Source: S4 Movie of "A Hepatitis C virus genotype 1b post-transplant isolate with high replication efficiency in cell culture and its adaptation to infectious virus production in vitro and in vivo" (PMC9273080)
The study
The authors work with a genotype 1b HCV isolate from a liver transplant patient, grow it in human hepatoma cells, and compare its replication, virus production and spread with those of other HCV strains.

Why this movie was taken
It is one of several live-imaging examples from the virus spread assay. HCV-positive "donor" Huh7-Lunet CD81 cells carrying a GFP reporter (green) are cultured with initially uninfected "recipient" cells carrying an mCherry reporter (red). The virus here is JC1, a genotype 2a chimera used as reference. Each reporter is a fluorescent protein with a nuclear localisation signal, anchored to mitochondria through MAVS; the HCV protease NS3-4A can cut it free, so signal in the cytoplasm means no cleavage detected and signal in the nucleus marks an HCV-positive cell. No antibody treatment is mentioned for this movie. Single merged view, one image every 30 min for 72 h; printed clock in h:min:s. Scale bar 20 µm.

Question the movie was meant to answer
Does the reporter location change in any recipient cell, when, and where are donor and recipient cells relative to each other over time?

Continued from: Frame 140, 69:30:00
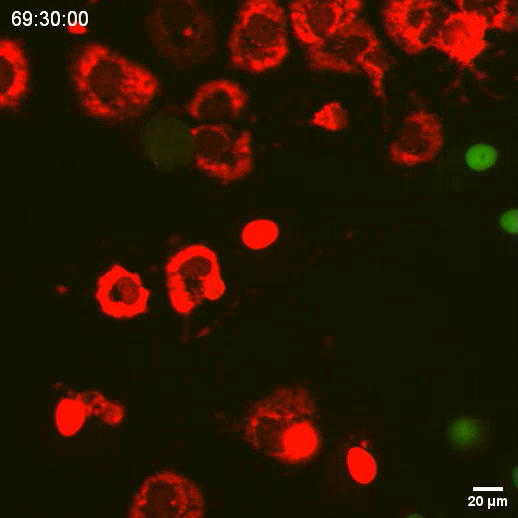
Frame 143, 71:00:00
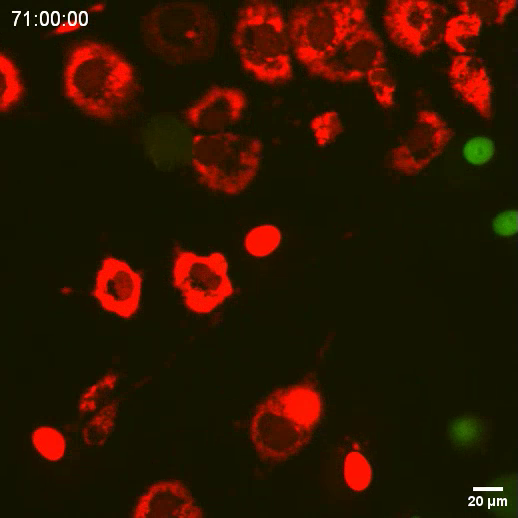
The small recipient was dividing, and its daughters show no detectable NS3-4A cleavage despite about 13 h beside an HCV-positive cell. The two lobes are separate cells by 70:00. By 70:30 both are spreading with mCherry networks around dark nuclei, so blebbing or death is ruled out and the filled lobe reflected thickness. Little free reporter was available for re-import, though infection below the cleavage threshold remains possible. The positive cell then crawls about 20 µm away, its nucleus ending some 35 µm from the nearer daughter's.

Near the donor daughters, an upper recipient rounds and becomes two cells by 70:30. One shows mCherry over its centre but is too compact and patchy to score.

The round bright recipient moves another 25 µm or so around the lower cell's dark nucleus, undivided, again supporting attachment or engulfment. The strongly labelled cell with moderate nuclear mCherry doesn't progress, which weakens the case for early cleavage. All three converted recipients stay nuclear; none joins them.

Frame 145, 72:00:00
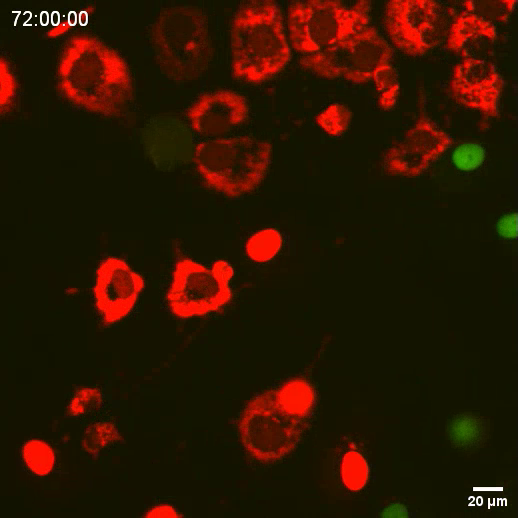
HCV infection ends the recording confined to one recipient family: three cells with nuclear mCherry, from the conversion at about 43.5 h, the sibling's at about 50 h, and one later division. None reverts or joins them by 72 h.

The patchy upper daughter left unscored at 71 h spreads around a dark nucleus by 71:30, so that division also lacks detectable NS3-4A cleavage. The recipient nearest the donor daughters stays dark-nucleated as the closer donor nucleus moves to about 30 µm away. The small recipient's daughters stay negative too, though late infections may not yet show.

At the lower edge, a recipient narrows, then becomes a saturated rounded body, probably entering mitosis; mostly out of view, it can't be scored. A GFP-positive donor nucleus returns at that edge by 72:00, about 40 µm from the sibling's. It is most likely a daughter of the lower distant donor, which has straddled that edge since its division near 41 h, rather than a new arrival. The round bright recipient now projects beyond its host cell, favouring adhesion over engulfment.

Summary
Each hepatoma cell carries its own infection sensor: NS3-4A cuts a mitochondria-anchored reporter at its MAVS tail, and the freed protein enters the nucleus. Donors were GFP-nuclear, hence HCV-positive, from 0 h or soon after. Recipients multiplied through repeated divisions with mCherry around dark nuclei until about 39 h. One recipient, born at 31.5 h, became equivocal at 40.5–42 h, clearly nuclear by 43.5 h, and had lost nearly all cytoplasmic mCherry by 51 h. Its sibling was more nuclear than cytoplasmic by about 50 h and completed the switch near 64 h.

The first converted cell divided at 55.5–56 h. Its soluble reporter spread through the mitotic cell, then re-entered both nuclei from 56.5 h, so infection passed to both daughters. The cluster donor did the same at 64–66 h. The three positive recipients remained so to 72 h, while every other scorable recipient lacked clear cleavage, including several born close to infected cells.

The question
Reporter location changes in one recipient (dark nucleus at 39 h, nuclear by 43.5 h) and in its sibling (by about 50 h, isolated from a bright neighbour by 58 h and again at 66.5 h). The third positive cell arises by division.

The two siblings can be followed back, through divisions at 31–31.5 h and 9.5 h, to the large recipient beside the cluster donor at 0 h. Nuclei in that line lay about 42 µm from the donor's for the first 5 h, 62–65 µm at 11–18 h, 86 µm at 30.5 h, 115 µm at 36.5 h and 140 µm at 45 h. So the converting cells are far from any visible donor when they turn positive, but their ancestors were near one. Cleavage lags transmission, so early contact or short-range virus from the cluster donor is plausible; diffusing virus or a source outside the field isn't excluded, and the movie can't identify the route.

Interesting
1. Closest contact didn't predict infection. The small recipient abutted the donor nucleus at 3.5–5 h, yet its descendants stayed negative, one even after some 13 h beside a positive cell. In the infected family only one branch of the 9.5 h division converted, so infection between 9.5 and 31.5 h would explain both siblings. Confidence: moderate; early infection diluted unequally at division would look similar. Test: repeat lineage tracking with HCV RNA staining, and entry-blocking antibody added at different times.

2. The siblings share a mother but convert about 6–8 h apart. The sibling's nuclear mCherry had roughly doubled between 36.5 and 45 h, against about a one-quarter rise in a negative recipient, so it may have begun early and gone slowly. Confidence: moderate, because a neighbour overlapped it. Both nuclei later saturate the display, so their final levels can't be compared. Test: unsaturated whole-cell intensity and single-cell HCV RNA counts in sister pairs.

3. The lobed-nucleus donor releases GFP at 52 h and loses about four-fifths of its signal between 53.5 and 54 h, leaving a blurred, undivided spot that partly rebrightens by 72 h. Its compact bright body was already present in the mitotic mother at 0 h, so an older segregation error may have led to failed mitosis, detachment or death. Confidence: low to moderate, since focus changes too. Test: chromatin and caspase reporters, comparing infected with uninfected cells.

